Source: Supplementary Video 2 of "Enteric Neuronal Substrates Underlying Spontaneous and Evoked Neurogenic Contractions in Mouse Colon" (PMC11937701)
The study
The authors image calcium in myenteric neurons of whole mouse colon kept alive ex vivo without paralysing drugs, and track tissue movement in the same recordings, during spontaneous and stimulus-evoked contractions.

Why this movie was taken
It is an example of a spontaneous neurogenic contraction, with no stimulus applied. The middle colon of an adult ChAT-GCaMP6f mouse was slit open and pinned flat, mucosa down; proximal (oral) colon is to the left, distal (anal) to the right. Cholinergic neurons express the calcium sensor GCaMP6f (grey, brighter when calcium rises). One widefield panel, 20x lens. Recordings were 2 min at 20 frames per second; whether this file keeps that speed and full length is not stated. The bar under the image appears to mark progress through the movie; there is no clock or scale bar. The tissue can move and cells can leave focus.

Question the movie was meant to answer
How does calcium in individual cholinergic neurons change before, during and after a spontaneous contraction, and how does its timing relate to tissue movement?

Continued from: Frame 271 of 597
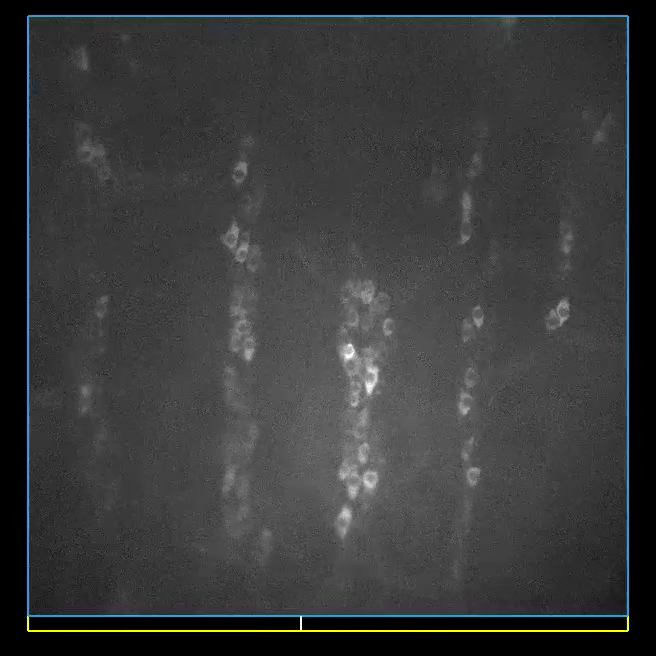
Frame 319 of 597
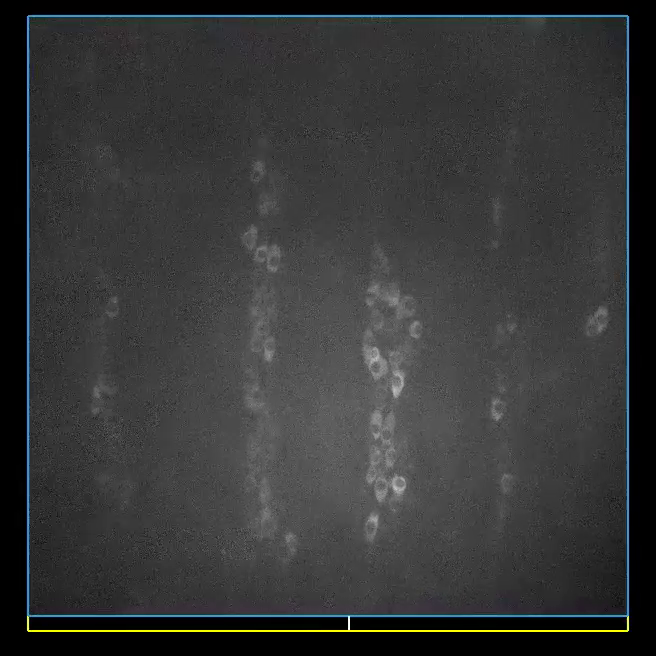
Calcium is now clearly falling in the cholinergic neurons, while the colon wall slows its anal movement but does not turn back. Summed fluorescence of the more anal central ganglion holds until about frame 275 and then drops steadily, losing about a third by frame 319, although many of its cells keep sharp rings. Decay after firing slows or stops explains this better than defocus. The long-filled brightest soma falls below the display ceiling and shows its dim nucleus again, the elongated neuron loses nearly half its signal, and a ring-shaped cell near the lower end falls least, so the decline is shared but uneven. Oral and anal strands also fade, with some loss of outline.

The most anal neurons travel about three times as far as the most oral, adding about 5 to 6 percent to ganglion spacing. Ganglia keep their circumferential length or lengthen by about a percent. Longitudinal muscle is therefore still yielding, without visible new circular contraction, and the slowing suggests the anal pull is nearing balance with tissue tension. Calcium falls while the tissue is near its most stretched, so sustained stretch does not keep these neurons active.

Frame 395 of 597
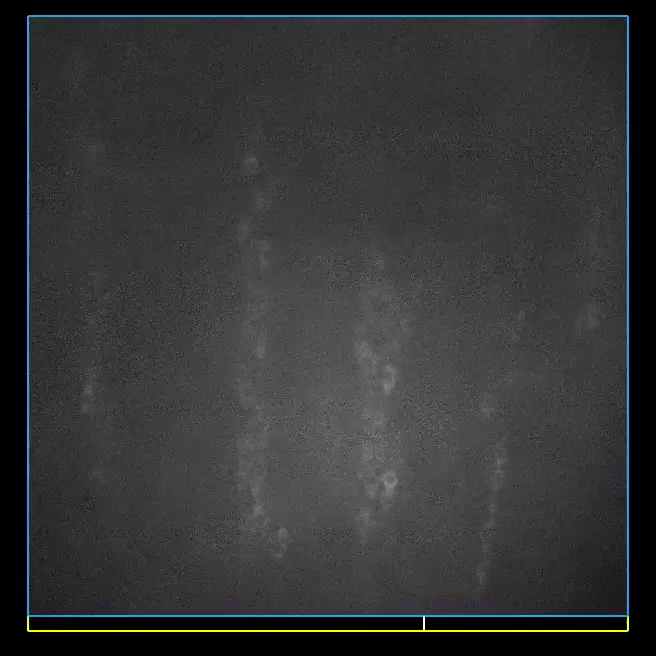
The cholinergic neurons complete their calcium decline as the anal pull gives way. Summed fluorescence of the more anal central ganglion keeps falling smoothly and by about frame 375 returns to its level just before recruitment, where it stays. Together with the fall already under way at frame 319, this smooth return to a baseline fits decay after firing ends better than a wall simply sinking out of focus, although blurring and tilt affect individual cells. The elongated neuron and the ring-shaped cell near the lower end stay visible longest, and a chain of cells lower in an anal strand emerges briefly, probably as the plane shifts.

The colon wall barely moves until about frame 344, then creeps back orally. Ganglia from the oral strand to the anal central ganglion travel nearly the same distance, with a slight common drift along the circumference, so most of the lengthwise stretch remains. Local longitudinal muscle is therefore probably still relaxed or passively extended, and the tissue is being carried by mild oral tension or slow recoil. Ganglia do not shorten around the circumference, giving no sign of local circular contraction.

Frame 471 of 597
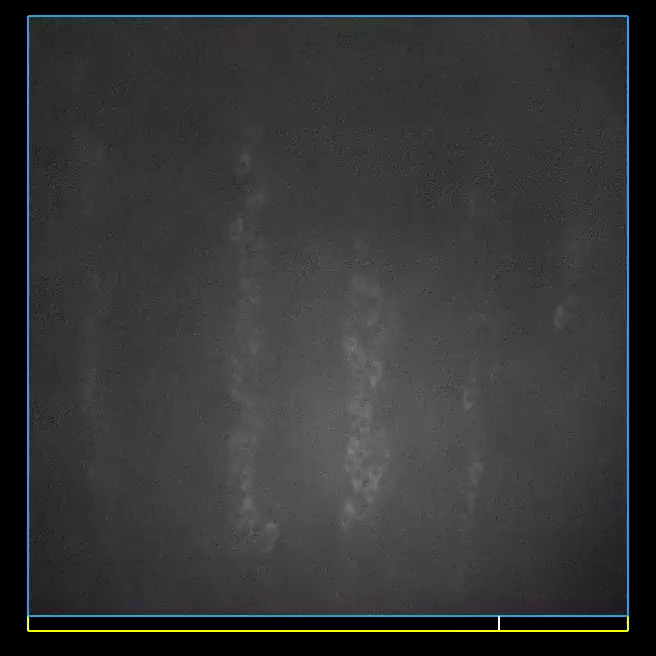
The colon wall is now recoiling: it keeps creeping orally and gives back part of its lengthwise stretch. The most anal visible neuron travels several times as far as the oral strand, so ganglia draw closer along the gut by about 4 to 5 percent, unlike the nearly uniform drift before. This slow, fairly steady return without a local calcium burst fits fading anal pull plus elastic recoil or returning longitudinal tone better than a new neurogenic contraction. Ganglion length around the circumference is nearly unchanged, so circular muscle shows no clear contraction.

The cholinergic neurons are at a resting level: summed fluorescence of the more anal central ganglion is flat. Its ring-shaped cell near the lower end stays strong until about frame 420, then fades towards its neighbours' brightness, so it is one of the last to settle. Those neighbours meanwhile resolve into modest rings with dim nuclei. Calcium decay could explain its fading, but a plane shift probably contributes, since an anal strand's lower chain disappears as the most anal soma sharpens.

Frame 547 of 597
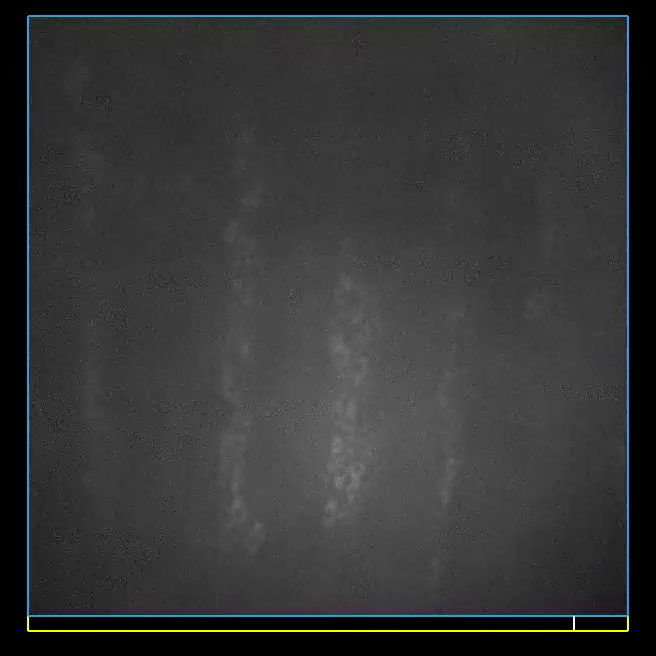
The colon wall keeps recovering its length: the most oral strand now hardly moves, while displacement grows steadily toward the anal side. Ganglia therefore draw closer along the gut by about another 5 to 6 percent, so roughly half of the stretch gained after the reversal has been given back. The central ganglia creep only slightly until about frame 509, then move orally faster. With the oral edge almost stationary, an oral pull no longer explains the motion well; elastic recoil or returning longitudinal muscle tone within the local tissue fits better. Ganglia keep their circumferential length, so circular muscle shows no clear contraction.

The cholinergic neurons accompany this shortening without a shared calcium rise, which argues against a fresh local excitatory burst. In the more anal central ganglion, somata stay as modest rings of similar brightness. Individual somata in the anal strands fade, but they also lose outline, so a plane shift explains this as well as falling calcium.

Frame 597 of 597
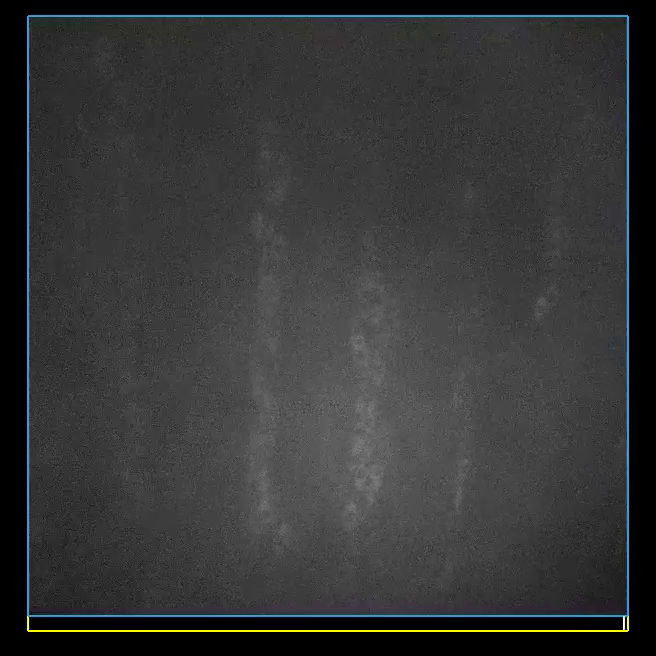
The colon wall has turned back toward the anal side, but it keeps recovering its length, so the local longitudinal muscle is probably still regaining tone or recoiling. The most oral strand and oral central ganglion now travel roughly three to four times as far as the most anal soma, bringing ganglia about another 5 to 6 percent closer along the gut. Most movement happens before about frame 580, then slows. Shortening that continues after the moving edge switches from anal to oral supports a local process, although easing oral tension could set the direction. The oral central ganglion lengthens by about 3 percent around the circumference, so circular muscle is more likely relaxing than contracting.

The cholinergic neurons show no shared calcium rise, and the more anal central ganglion stays at its resting level of summed fluorescence. A mid-ganglion soma there and the most anal soma stand out late, but oral cells blur meanwhile, so isolated firing and refocusing remain indistinguishable. The burst that began around frames 150 to 158 and peaked near frame 207 therefore remains the movie's only coordinated activity.

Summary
In the myenteric plexus, cholinergic motor neurons excite muscle and interneurons link ganglia along the gut, while wall movement can feed back onto them. Few neurons are bright at frame 1. The wall rocks, then steps anally between about frames 113 and 135, and the oral side shortens lengthwise as the step ends, without a shared calcium rise. From about frames 150 to 158 somata in both central ganglia brighten together, and the wall moves orally from about frames 160 to 165, fastest near frame 195. Both central ganglia shorten around the circumference by roughly 3 to 5 percent from about frame 176, so modest local circular contraction may add to a pull from oral muscle. Calcium peaks near frame 207 in the more anal central ganglion, at more than three times its earlier level. The wall reverses around frames 225 to 232 and stretches lengthwise to about frame 319, ending about a quarter longer than at frame 1. Calcium falls steadily from about frame 275 and is back to its pre-burst level by about frame 375. Most of the stretch then recovers. Frame numbers are used because playback speed is unknown.

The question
Largely. Before the contraction most neurons are dim. Many then rise together, starting several frames before oral movement, and keep climbing as it accelerates. Their calcium peaks after the fastest movement, declines partly through the reversal, stays high during the lengthening, and returns to baseline while the wall is nearly still. Calcium therefore leads the oral movement slightly and outlasts it. It does not lead all movement: the anal step comes first, as an earlier wall shift also does in the study's second spontaneous example. In its pan-cellular sensor movie longitudinal fibres light up during an anal shift, followed by circular muscle and neurons. Depth changes overlap with the onset, and the brightest cells reach the display ceiling. The movie does not show that these neurons caused the contraction, and muscle is unlabelled.

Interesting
1. The oral central ganglion peaks near frame 193, the more anal one near frame 207, and the next anal strand starts to rise only around frame 185 and levels off near frame 208. Activity may recruit ganglia progressively toward the anal side. Confidence is low to moderate, since focus and illumination improve for anal tissue as it moves. A wider field with a calcium-insensitive reference label would test it.

2. The wall reverses at its anal side first (about frame 225) and orally later (about frame 232), then lengthens well beyond its starting spacing while cholinergic calcium is still high. Unseen inhibitory neurons may relax longitudinal muscle while anal muscle pulls. The lengthening is clear, but this cause is speculative. Wider imaging with a nitrergic-neuron sensor, and blocking nitric oxide synthesis, would test it.

3. Two somata near the lower end of the oral central ganglion are bright at frame 1 but fade while others are active: one dims before the burst, the other loses about half its signal between frames 201 and 224. They could be neurons active at rest and silenced around contraction. Confidence is low because focus and illumination differ. Tracking identified cells through depth across repeated contractions, then staining them for subtype, would test it.

